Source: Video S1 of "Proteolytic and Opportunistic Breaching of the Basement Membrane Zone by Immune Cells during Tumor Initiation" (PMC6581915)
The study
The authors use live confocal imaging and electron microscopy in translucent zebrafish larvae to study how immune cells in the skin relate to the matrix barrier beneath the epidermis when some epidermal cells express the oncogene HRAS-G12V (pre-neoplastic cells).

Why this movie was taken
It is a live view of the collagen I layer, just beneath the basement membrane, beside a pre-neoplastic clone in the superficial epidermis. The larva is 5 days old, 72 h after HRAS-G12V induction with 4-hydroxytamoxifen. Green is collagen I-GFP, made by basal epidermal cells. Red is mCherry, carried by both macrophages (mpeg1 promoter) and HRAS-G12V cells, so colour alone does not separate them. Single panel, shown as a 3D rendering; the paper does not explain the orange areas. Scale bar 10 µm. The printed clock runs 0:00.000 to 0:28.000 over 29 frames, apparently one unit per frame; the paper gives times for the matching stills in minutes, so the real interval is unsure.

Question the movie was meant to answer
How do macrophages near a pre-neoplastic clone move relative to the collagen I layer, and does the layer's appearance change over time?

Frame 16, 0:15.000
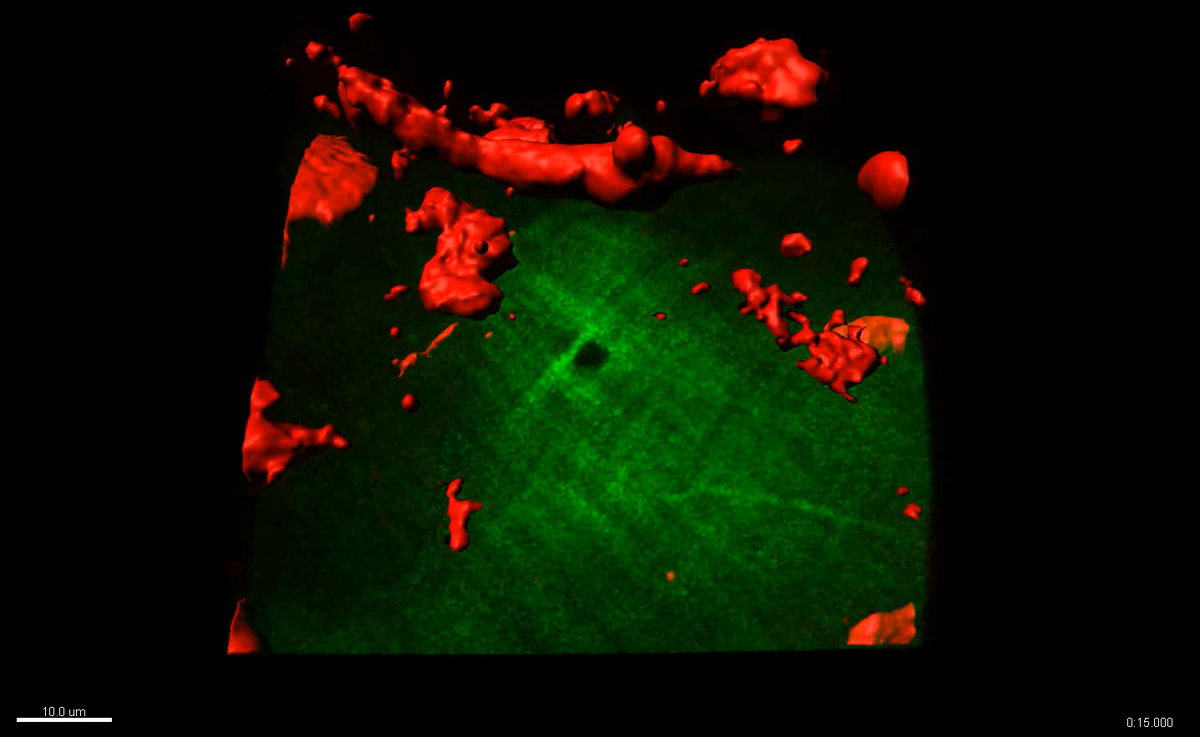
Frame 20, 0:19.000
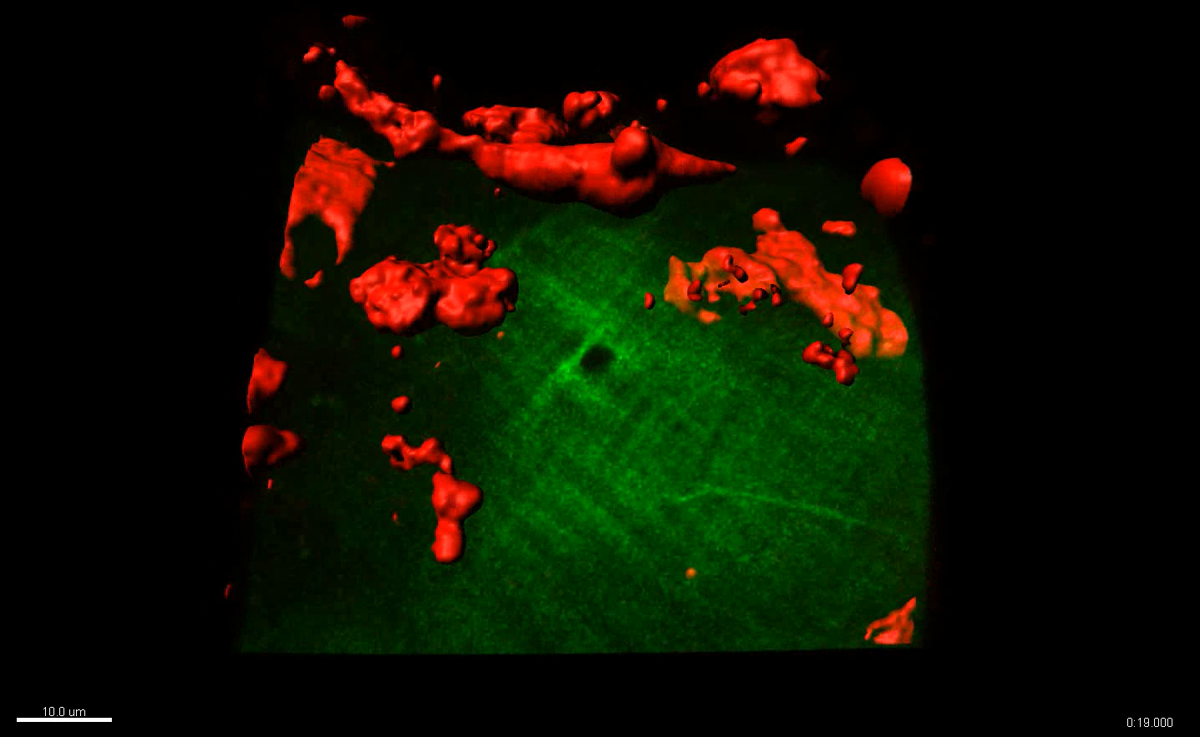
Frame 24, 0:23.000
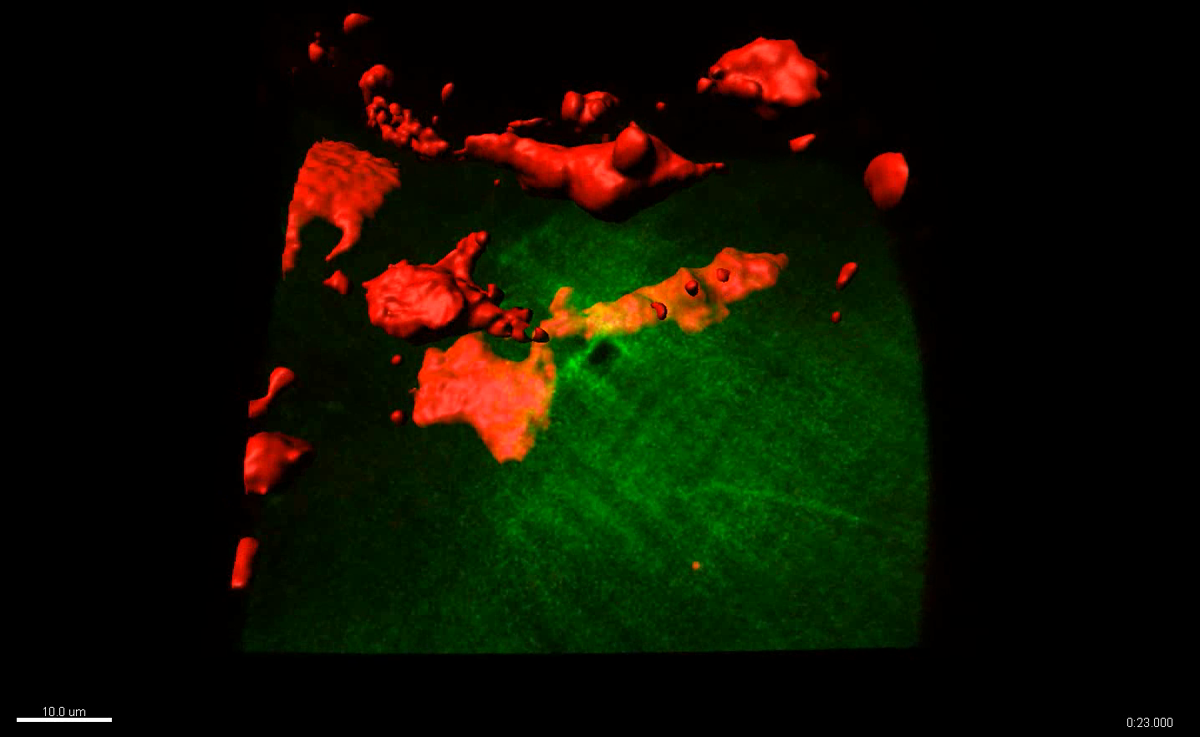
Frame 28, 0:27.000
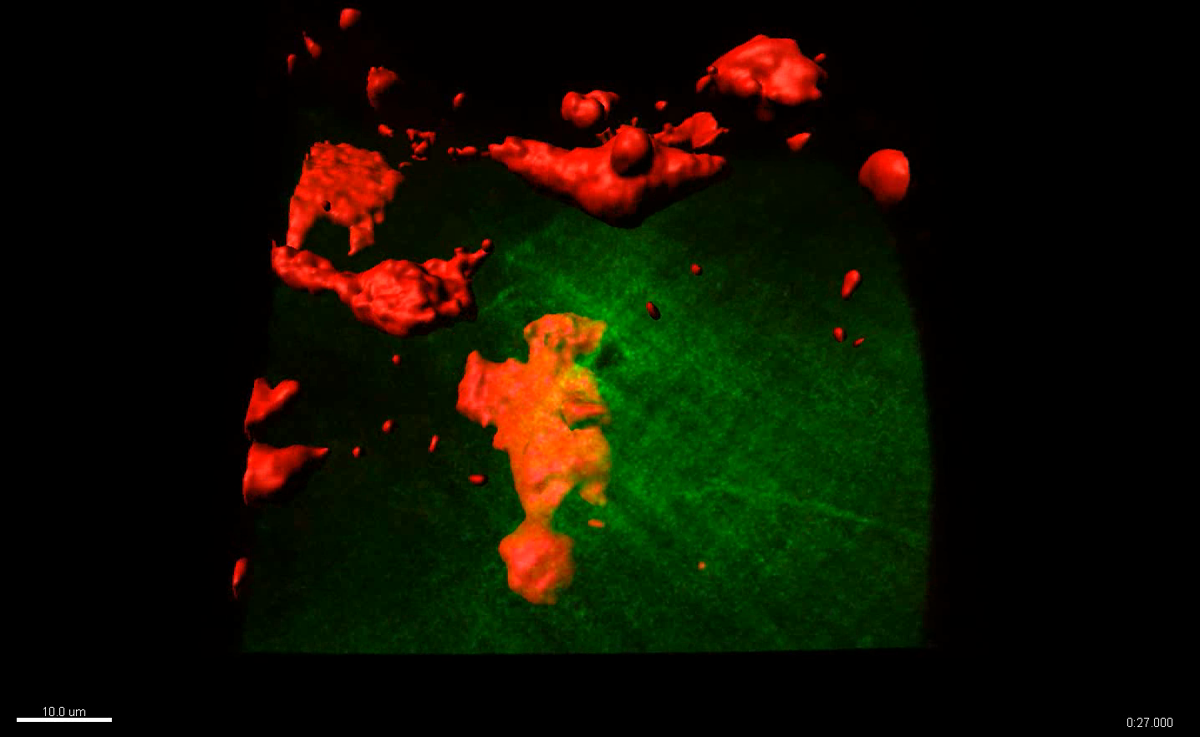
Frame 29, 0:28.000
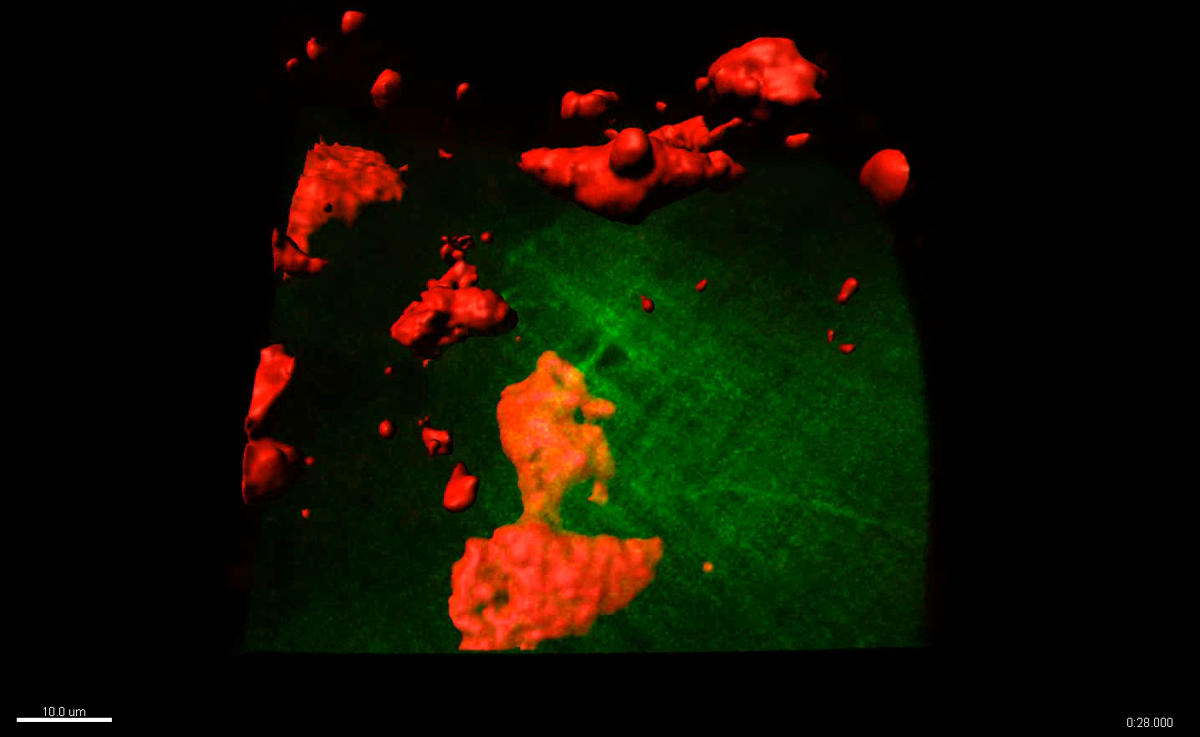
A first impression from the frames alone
The hole becomes smaller and partly fills with collagen signal as a second cell passes. Seen: after staying open and dark through frames 21 to 23, the gap shrinks from frame 24 and remains a small, soft-edged wedge in frames 28 and 29, when no mCherry fills it. Earlier measurements gave about 6 falling to 2 µm², with collagen-GFP inside rising to about 40% of the surrounding sheet. Inference: the cell may have dragged fibres back over the hole, making macrophages possible closers of openings as well as users of them. Tilt, residual cell cover or fluorescent collagen carried by the cell are alternatives.

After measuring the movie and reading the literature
A collagen hole narrows after a cell crawls beneath
In one zebrafish larva, one 3 to 4 micrometre hole in the collagen sheet under the skin became smaller and partly filled within minutes while a red cell, probably a macrophage, spread beneath it; the paper already reports that such holes sometimes shrink after immune cells pass, and whether the cell caused it is untested.

The cause of this closure cannot be tested here: the movie is a rendering, it stops while the red cell is still beside the hole, and there is one hole in one larva. What follows separates what is seen from what is guessed.

Seen: a 3 to 4 µm opening in the collagen sheet narrows and partly fills. Its area at half the surrounding brightness lay between 5.2 and 7.7 µm² in all 16 measurable frames before frame 24, then 4.3, then 2.1-2.7 in 5 of 5 later frames. The size of the loss depends on the method. A half-depth outline and an ellipse fit give about 40%, because some of the change is the dark centre brightening rather than the rim moving. That brightening is absolute, while the sheet dims. Sheet texture and registration exclude general defocus and tilt, but local defocus or bending at the rim stays possible.

The steep loss comes in frames 23-25, as an orange cell, which I read as beneath the sheet, reaches the hole; in frames 26 and 27 it shows through the gap. Matching published stills gives about 1.6 minutes per frame, inferred from a check. Minutes are too short for new collagen, since wounds in this line stay empty for up to three days. Patches around the hole shift towards it on 8 of 8 sides in frame 29, though only by about 0.3 µm in a whole-pixel test.

Several measurements go the other way. The hole was already down to 5.2 µm² in frame 12 with the nearest cell 8 µm away. Before frame 24 its size did not follow cell distance (rho -0.29), and it was drifting down (rho -0.60, p 0.014). Half-depth radius fell clearly in only 4 of 8 directions, as bending would give. I put cell-driven displacement at about 45%, with late relaxation, rim bending and cell-borne or blurred signal sharing most of the rest.

The paper has the main result. Its text says traversed holes sometimes shrink after the immune cell has passed, citing Figure 2G, whose last still is frame 29. I found no mention of the time course, the fill, the earlier recovery or the second cell. The other movie offers no fair comparison. Path dilation and relaxation by leukocytes in vitro is related but opposite in direction.

The observation holds and is already in print. Macrophages as closers of holes rests on one event.

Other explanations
1. Slow relaxation after the first crossing, the second cell coincidental (about 18%). For: downward trend before frame 24, decline from frame 21, and the paper's own wording. Against: recovery in frames 16-20, then a steep drop on arrival.
2. Local bending or foreshortening of the rim, true area unchanged (about 16%). For: loss in 4 of 8 directions, mainly the short axis (2.83 to 1.98 µm; 3.63 to 3.15 µm long axis), one oblique view. Against: neighbouring sheet not foreshortened; patches move in on 8 of 8 sides.
3. GFP-bearing cell material or a thin process below the mCherry threshold, or local defocus of the rim, filling the hole (about 16%). For: macrophages containing collagen-GFP in Fig. 2F; edge widths average slightly more in frame 29 than 20; a blur of 0.75 µm would give a core of 0.42 in a narrowed empty hole. Against: the fitted blur in frame 29 is 0.28 µm, which predicts about 0.18, and the rim itself changes.
4. New collagen (under 5%). Against: wounds in this line stay collagen-free up to 3 days.
5. General drift, defocus, bleaching or mCherry cover alone (under 3%): controls in checks.

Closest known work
PMC6581915 (opened; source, nearest): same hole, same last frame, shrinkage stated and attributed to an immune cell having passed through. Left as new: only the time course, the partial fill, the earlier narrowing with recovery, and the coincidence with a later cell beneath.
PMC6080847 (opened, passages): same collagen line; wound margins wrinkled as if released from tension, gaps collagen-free up to 3 days. Large wounds, not small holes.
PMC12307229 (opened, passages): dendritic cells push outward to dilate a path; the substrate relaxes as the nucleus exits. In vitro, dilation rather than closing.
PMC9498339 (opened, passages): perforations around cancer spheroids expand over time, the opposite direction.
PMC7226149 (opened, passages): review restating the weak-spot route.
PMC6992796 (search abstract only): macrophages add collagen to heart scars.

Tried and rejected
Automatic minimum finder locked onto dark cell edges in frames 5-8, 10, 13 and 15; those are not used. First mmc3 tracker failed, redone in a check, where frames 4 and 8 still lock onto the passing cell. Frame 28 ellipse fit rejected (depth at bound, blur 0.75 µm). Frames 26-27 not used as proof of fill, since a cell lies under the hole. Area against cell distance was tested as evidence of cause and failed outside the one event. The first report's claim that the first crossing itself left the hole narrowed is withdrawn: frame 9 measured 7.7 µm², and narrowing appeared in frame 11. Searches for hole closure by macrophages, haemocytes or recoil gave no closer case.

